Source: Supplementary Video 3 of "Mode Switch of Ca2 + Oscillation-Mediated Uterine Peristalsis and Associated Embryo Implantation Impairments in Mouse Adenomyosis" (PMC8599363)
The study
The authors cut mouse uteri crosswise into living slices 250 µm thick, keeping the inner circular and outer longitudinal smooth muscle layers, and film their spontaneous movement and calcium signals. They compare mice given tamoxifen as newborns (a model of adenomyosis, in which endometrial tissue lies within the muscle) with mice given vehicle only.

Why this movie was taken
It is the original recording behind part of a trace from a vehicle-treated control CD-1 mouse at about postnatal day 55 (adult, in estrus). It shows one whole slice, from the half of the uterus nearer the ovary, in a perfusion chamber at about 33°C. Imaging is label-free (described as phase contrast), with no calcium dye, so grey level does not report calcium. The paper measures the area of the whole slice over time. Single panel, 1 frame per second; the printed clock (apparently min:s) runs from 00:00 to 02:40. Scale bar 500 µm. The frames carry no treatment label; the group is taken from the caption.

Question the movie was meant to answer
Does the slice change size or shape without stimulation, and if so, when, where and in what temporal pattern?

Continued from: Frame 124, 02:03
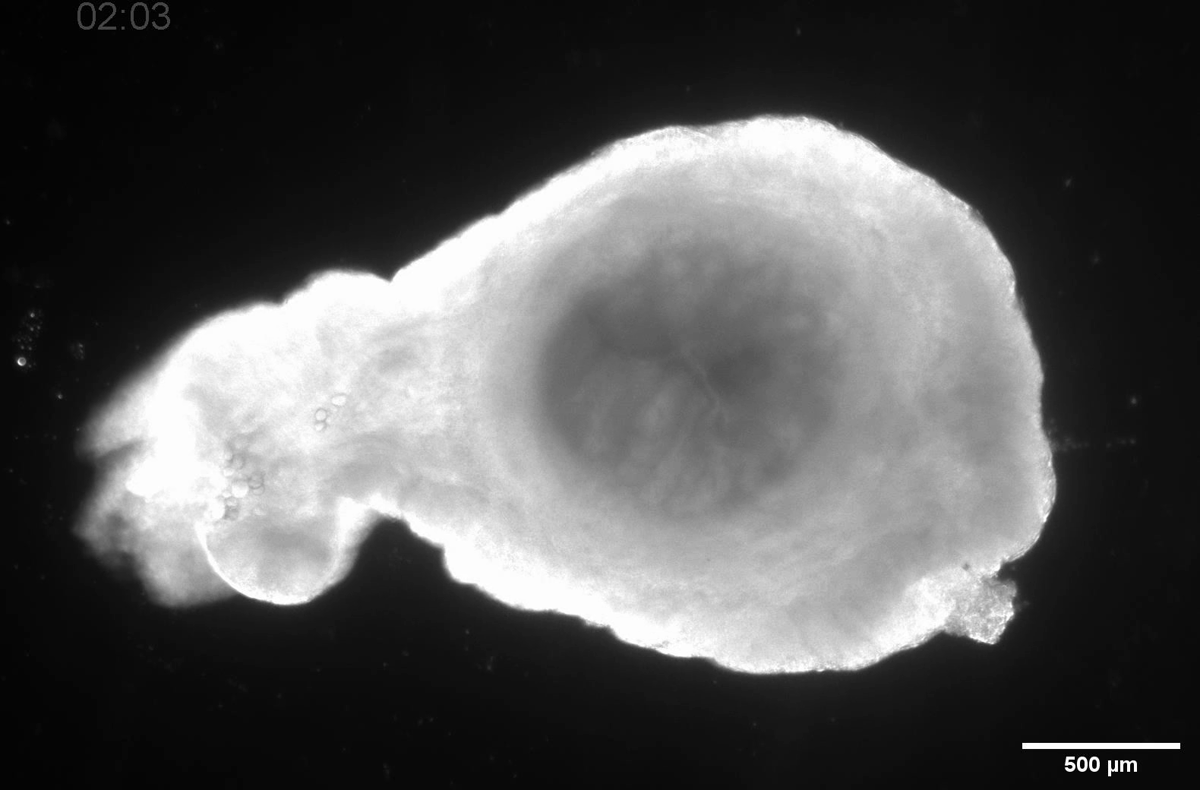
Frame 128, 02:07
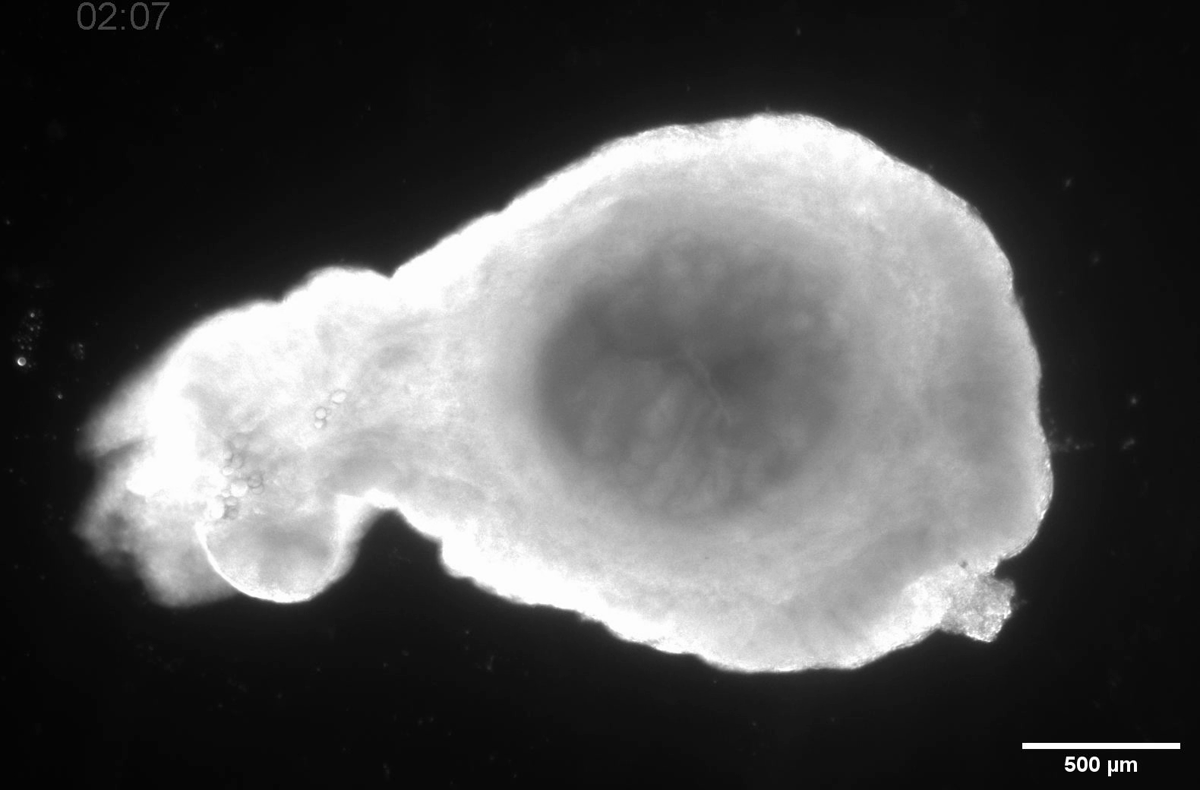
The contraction that began at 02:03 becomes the deepest so far and then relaxes. At 02:04 the mesometrial side joins, about a second after the far side: the endometrial border facing the mesometrium moves in by roughly 15 µm more, and the notched flank serosa reverses and slides several tens of micrometres toward the junction. The core is then about 10% below its resting area, and by 02:05 the whole slice is about 2% below. From 02:06 both reopen, the core faster, and the mesometrial border has moved back by 15–20 µm by 02:07.

The order is therefore the reverse of the first four contractions, as expected if excitation started elsewhere in the ring and reached the mesometrial fibres later. This argues against a softer mesometrial wall as the whole reason that side usually moves first, although the wall's stiffness could still set how far it moves. The extra depth shows no sign of incomplete recovery after only eight seconds: the added loss of slice area is about 1%, similar to the third contraction, and it sums with what the fourth had left.

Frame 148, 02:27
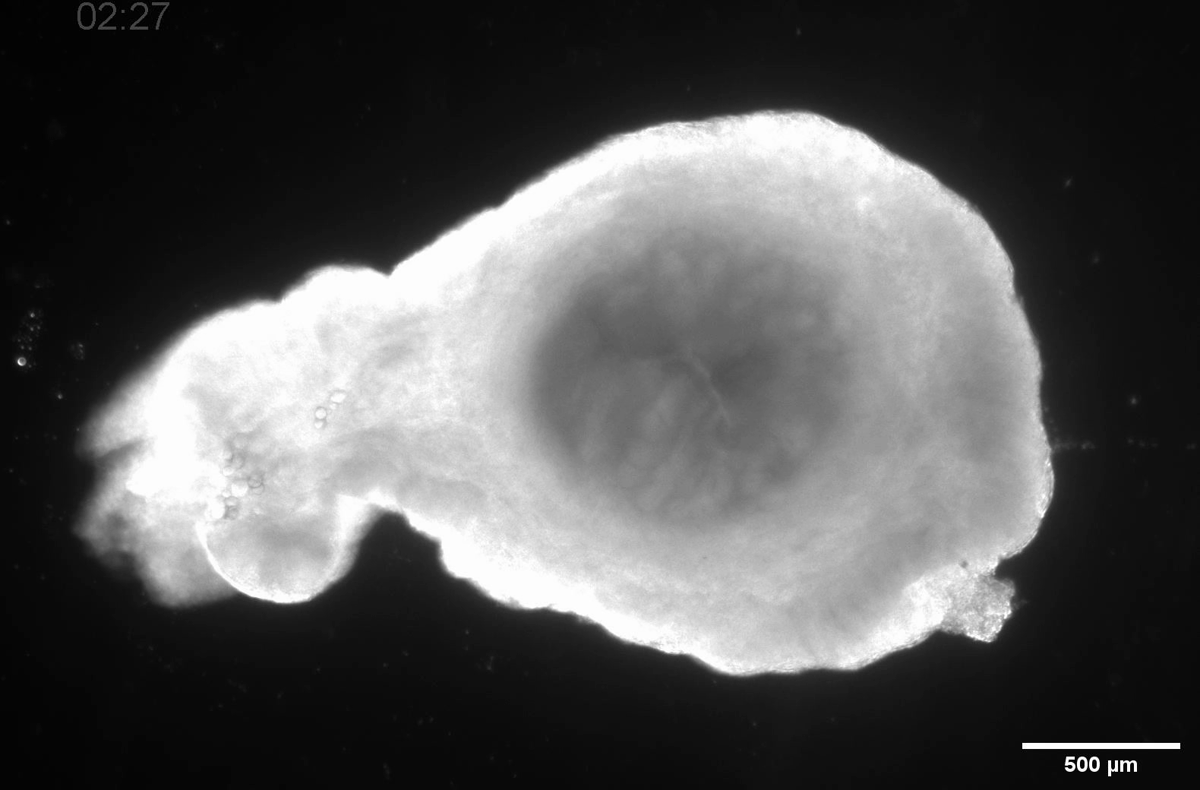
The muscle relaxes slowly after its fifth contraction, and no sixth occurs in these 20 seconds. The endometrium re-expands gradually by roughly 15 µm toward the mesometrium and the lower flank, and the serosa on both flanks eases outward by about 10–15 µm. The mesometrial base drifts back only a little and the droplets hold nearly still. The lumen and folds sharpen, as expected if the core is decompressed or settles back into focus.

The recovery has the same slowing form as those after the second and third contractions, but it starts from a smaller slice and takes longer: the outline reaches half-recovery about ten seconds after the peak and is still some 0.6% below rest at 02:27. Deeper, summed shortening probably leaves more calcium to clear and more myosin to dephosphorylate, or stretches tissue that recoils slowly.

About 24 seconds have passed since the fifth contraction began, so two closely spaced contractions are again followed by quiet. With the single third event, that suggests irregular pacing with occasional pairs.

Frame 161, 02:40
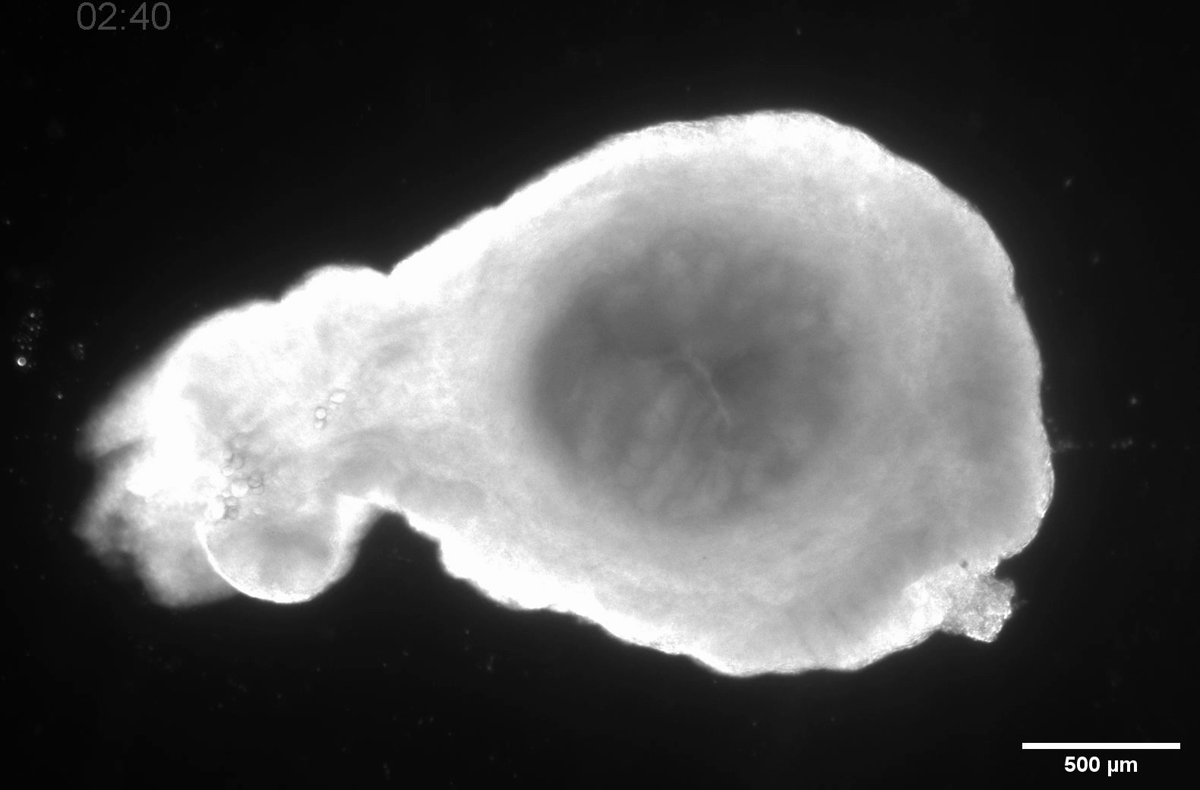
The muscle ends the recording without a sixth contraction, still completing its relaxation. Over these 13 seconds landmarks move by only a few micrometres, but the whole slice widens by a further 0.2% and is still about 0.35% smaller than at its fullest. Elastic recoil and any fading tone are therefore not yet in balance.

About 37 seconds have passed since the fifth contraction began. The muscle has already rested for 53 seconds and then contracted strongly, so this silence does not imply fatigue.

Across the movie, this control slice contracted five times without added stimulus, at 00:19, 00:27, 01:20, 01:55 and 02:03, or intervals of roughly 8, 53, 35 and 8 seconds, with an extra squeeze inside the fourth. The muscle therefore probably contains its own pacemaking activity, independent of the ovary and central nerves, though local nerve endings or prostaglandins could contribute. Movement began beside the mesometrium and reached the far side up to a second later in the first four, but the fifth started in another pattern. A preferred but not fixed starting site is the likeliest reading, although without calcium or electrical recording uneven wall stiffness cannot be excluded.

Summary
This control uterine slice rests as a muscular ring around soft endometrium and intermittently squeezes that core without added stimulus. It contracted at about 00:19, 00:27, 01:20, 01:55 and 02:03, with a second squeeze at 01:58 inside the fourth. Each contraction took two to four seconds to peak and narrowed the core by about 9–10% of its resting area. The endometrial border moved inward on nearly all sides, by up to about 40 µm facing the mesometrium and about 30 µm on the far side. The outline shrank too: the slice lost about 1% of its area in single contractions and about 1.7–2% when a second began before the first had relaxed. Core and outline then reopened together along a slowing curve that continued throughout the rests, and at 02:40 the slice was still about 0.35% below its fullest size.

In uterine muscle generally, action potentials admit calcium through L-type channels, gap junctions recruit neighbouring cells, and myosin shortens them; calcium clearance and myosin dephosphorylation relax them. That cycle probably operates here, with circular fibres squeezing the core, but calcium, voltage and myosin activity were not measured. Excitability within the slice is enough to start contractions without the ovary or central nerves.

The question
The movie answers this for one slice. Both size and shape change: the core and the whole-slice outline shrink together, reaching lows at 00:21, 00:29, 01:22, 01:58 and 02:04–02:05, and both recover afterwards. Movement is largest at the mesometrial-facing core border and the notched flank, and in the first four contractions it starts there and reaches the far side up to a second later. Contractions began about 8, 53, 35 and 8 seconds apart, with rests including 00:30–01:19 and 02:07–02:40, so the pattern is intermittent and irregular, with occasional pairs. Because each contraction leaves a recovery lasting many seconds, none of comparable size is likely to have been missed. Five contractions cannot define a rhythm, and one slice cannot establish what control uteri typically do.

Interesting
First, closely spaced contractions add up. The second and fifth began before the slice had reopened, and each took the outline to a deeper low, although the extra shrinkage was about 1%, as in single contractions. Residual tension or slow recoil could explain this. I am confident of the summing but not its cause; calcium and force recorded together would separate them.

Second, contraction usually starts beside the mesometrium, but the fifth began with the mesometrial base pulled the opposite way and the far side moving first. This favours a preferred but movable starting site over a softer wall alone. I am moderately sure of the order, given one-second sampling. Fast calcium imaging could locate the first active cells, and local indentation or trimming the mesometrium could test mechanics.

Third, the core reopens faster than the outline, regaining half its loss in about two to five seconds against seven to ten. Tension may fade later near the serosa, or soft endometrium may recoil faster than muscle. The difference is clear; its origin is open. Imaging calcium and strain in each layer, with slice thickness, would test it.

